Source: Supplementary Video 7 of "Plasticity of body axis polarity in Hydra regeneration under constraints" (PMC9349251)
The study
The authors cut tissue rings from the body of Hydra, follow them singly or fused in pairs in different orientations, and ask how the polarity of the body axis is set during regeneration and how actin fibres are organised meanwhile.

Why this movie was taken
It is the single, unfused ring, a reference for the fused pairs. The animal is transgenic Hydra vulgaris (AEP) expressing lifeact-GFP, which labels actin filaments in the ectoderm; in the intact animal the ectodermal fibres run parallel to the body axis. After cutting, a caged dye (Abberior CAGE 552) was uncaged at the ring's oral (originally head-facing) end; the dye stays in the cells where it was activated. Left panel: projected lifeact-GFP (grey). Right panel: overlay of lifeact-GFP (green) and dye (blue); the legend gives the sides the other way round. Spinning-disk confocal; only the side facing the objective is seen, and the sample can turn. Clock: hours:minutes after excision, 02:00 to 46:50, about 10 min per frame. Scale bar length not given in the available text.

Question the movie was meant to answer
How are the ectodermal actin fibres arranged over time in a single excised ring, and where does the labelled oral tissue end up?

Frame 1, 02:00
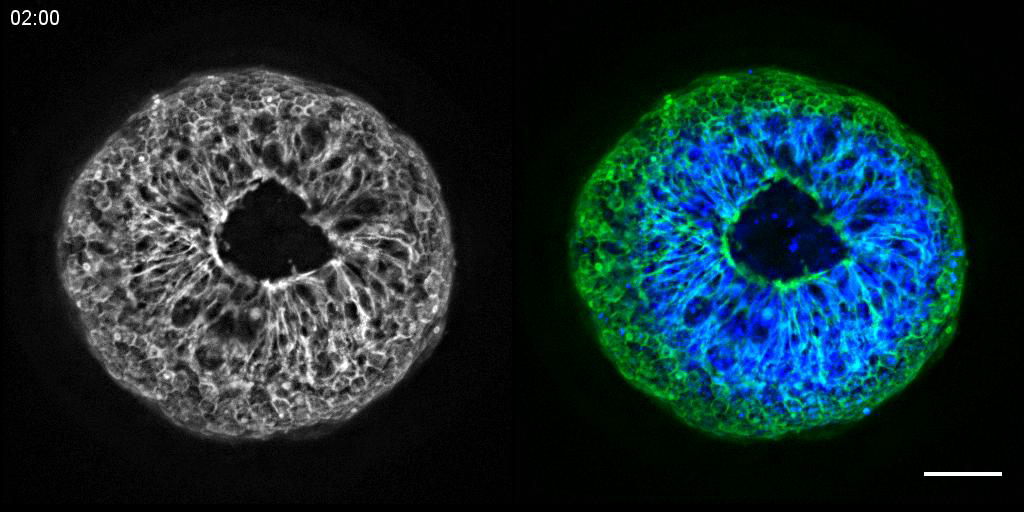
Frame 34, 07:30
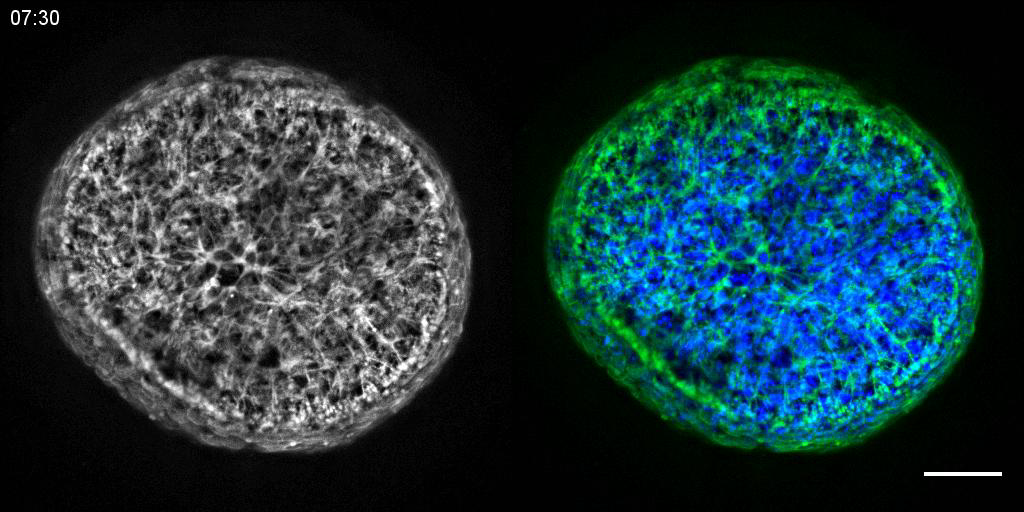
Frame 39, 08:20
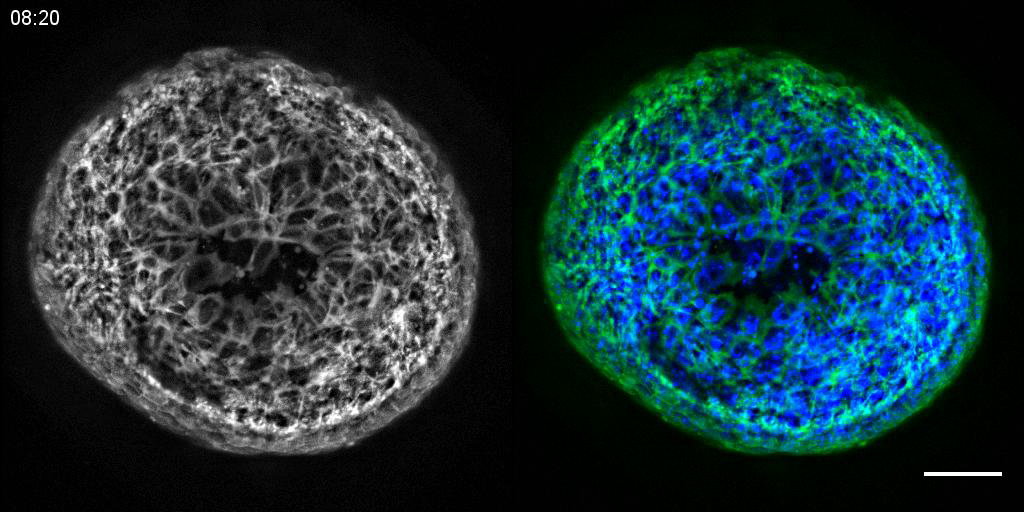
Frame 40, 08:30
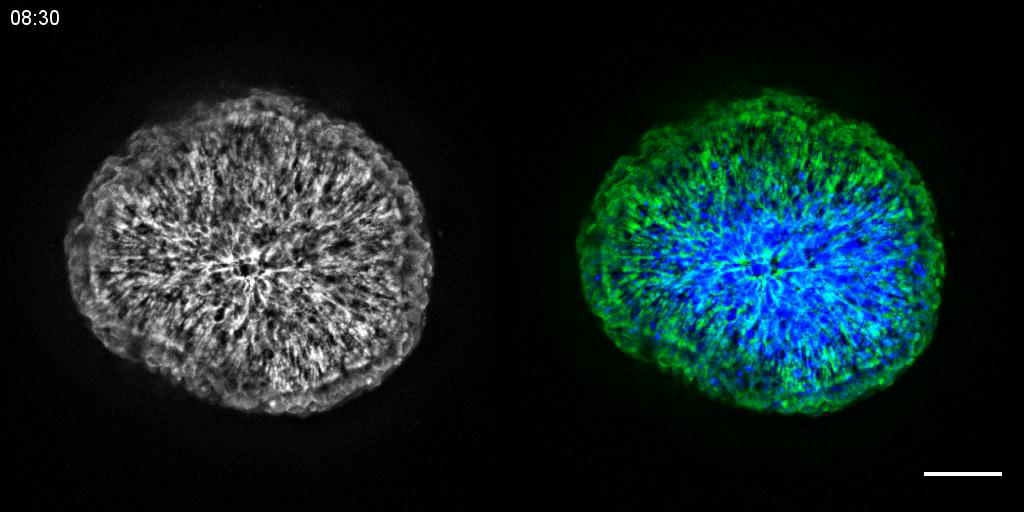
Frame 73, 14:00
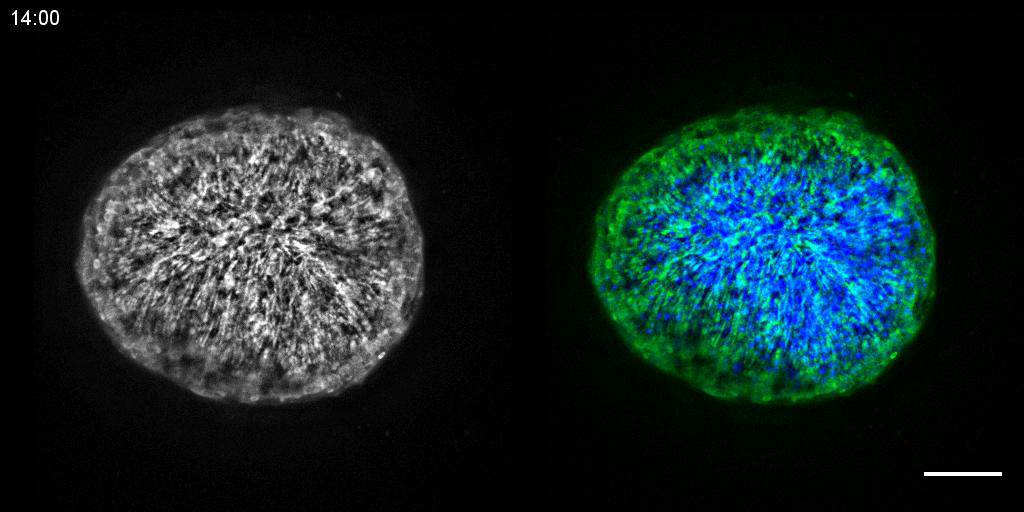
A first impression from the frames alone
A branched closure seam gives way to a point-like actin aster after the first probable rupture. Seen: from 03:10 to 07:00 the healed oral end carries irregular, branched, seam-like actin strands (clearest at 07:00), and the surrounding fibres do not all meet at one point. After the gap at 08:20, the 08:30 frame shows fibres converging cleanly on a small focus, and a radial pattern is still present at 09:30 and 10:40. Inference: reopening and re-closing, or the recoil that went with it, may have turned a poorly resolved wound seam into a single radial defect at the future head site. Rupture would then help to order the tissue as well as release pressure. The simpler alternative is that deflation makes fibres shorter, thicker and easier to see.

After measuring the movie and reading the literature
Collapse sharpens an actin star that already existed
In one regenerating Hydra ring, the star-like arrangement of muscle fibres at the future head was present as soon as the wound closed, blurred over the next hours, and looked sharp again for about two hours after the tissue collapsed, so the collapse did not create it.

The first reader saw a branched closure seam in the oral cap of a single Hydra ring turn, after a gap at 08:20, into a neat actin aster, and suggested that rupture helped to make the head-site defect. Two tests this needs cannot be done here: no oral view after the gap is as inflated as those before it, and no ring kept from rupturing was filmed.

The change itself is real. At 06:30-07:30 strands at the closure branch and do not share a focus; at 08:30 fibres meet at one. Radial order, on frames scaled to equal area, is about 0.5 before and 0.75 after, against a shuffled null near 0.2. Filter scale, fixed centre, zoom and blur do not remove the step. Area falls from 146k to 94k pixels in the same ten minutes, so a burst with loss of fluid is likely, though flow is not seen.

The starting point was misread. While the wound is closing, fibres already point at the hole, and at 03:20 they meet at one bright point. Early order, 0.78, matches the value after the gap, 0.76. The seam is a stage in which an existing aster has blurred, even among frames of similar area. The sharpened state does not last: by 11:00-12:10 order is back to 0.53. In this ring, then, the first rupture did not create the defect.

Nor does every collapse sharpen it. Of four area drops, order rises at the two largest (0.52 to 0.77, 0.49 to 0.69) and not at the others (0.64 to 0.60, 0.55 to 0.56). Large deflation with fibre shortening is the simplest cause, but it is inferred; area alone is not enough, and extraction depth is not excluded. Ruptured spheroids are reported to recover their former organisation (PMC11925399), and a laser hole in aggregates makes no defect (PMC12358849).

The source paper says that sealing itself makes the aster, at a point or spread over a small region. Its Fig. 4 shows this sample at 2 and 10 h, passing over the blurred stage; Fig. S1 shows 2 and 47 h. Movie 8 starts with an aster that also blurs, and shows no sharpening after a candidate gap, in clipped views.

Maintenance remains open but weak. Between collapses a pair of half-defects fits better than one aster in 8 of 8 frames, yet other frames, some soon after a collapse, do so too. Isotonic medium is known to let such asters split. This is one sample.

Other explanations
1. Reader's reading: rupture and reclosure turn a seam into the single defect (about 8%). For: large step exactly at the gap. Against: point aster at 03:20 before any gap (1 of 1 ring); the gain is temporary; in PMC12358849 a laser hole in aggregates produced no defect. Untested: rings that never rupture.
2. Rupture or recoil helps to keep an existing aster that otherwise loosens (about 12%). For: rises at 2 of 4 collapses; in frames 55-62 a two +1/2-defect pattern fits better than one aster in 8 of 8 frames (gain 0.07-0.15, separation 0.44-0.78 R) and at frame 64 one aster is enough (gain 0.00); isotonic medium, with fewer ruptures, lets +1 defects dissolve into +1/2 pairs (PMC11925399). Against: 2 of 4 collapses without rise; frame 65 again prefers a pair a little (gain 0.06), as do frames 42-44 soon after the first collapse (0.03-0.05) and tilted frames 72-92 (0.04-0.15), so tilt or shape can mimic it; isotonic medium also changes Wnt and stretch.
3. Imaging only: magnification, blur or a different extracted depth (about 10%). Zoom and blur do not reproduce the step, but frames 32-39 look like a thinner cellular network and the z-stacks are not available, so depth is not excluded.

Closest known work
Nearest: PMC11925399 (opened). Folded tissue fragments: ruptures occur at actin foci, chiefly the future head; foci precede them (n=33 holes, 19 movies); holes typically reseal in about 10 min; spheroids with very large ruptures appear to recover prior organisation; +1 defects are unstable in isotonic medium. Same: place, rupture, aster. Differs: fragments, not rings; no radial order before and after each rupture in the passages read.
PMC12358849 (opened): in aggregates, nematic order rises during inflation and drops at once on deflation, put down likely to imaging resolution; a laser hole makes no defect. Differs: other tissue, and here radial order about the pole rises on large deflations.
PMC9349251 (source, opened). PMC11740953, PMC8664257 (abstracts only).
Left as new: only the time course of loss and temporary return of radial order, in one ring.

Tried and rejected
Winding number on small loops: too noisy to use alone. Area-matched comparison across the gap: no overlap. First two-defect script failed, corrected in a check. Two-defect fit recovers synthetic separations of 0.4 R and more and gains at most 0.03 on simulated spheres tilted up to 30 degrees, but at 45 degrees it gains 0.29 because the single-centre search hits its limit, and real tilted frames 79-92 give large separations; splitting is suggestive only. My earlier single-frame claim of a rise at the third collapse (79-81) did not survive three-frame averaging (0.55 to 0.56). The 81-82 drop (0.40 to 0.53) is not counted because its 'before' window holds peak frame 80. Movie 8 order after frame 6 is mostly from clipped or turned views and is not used.

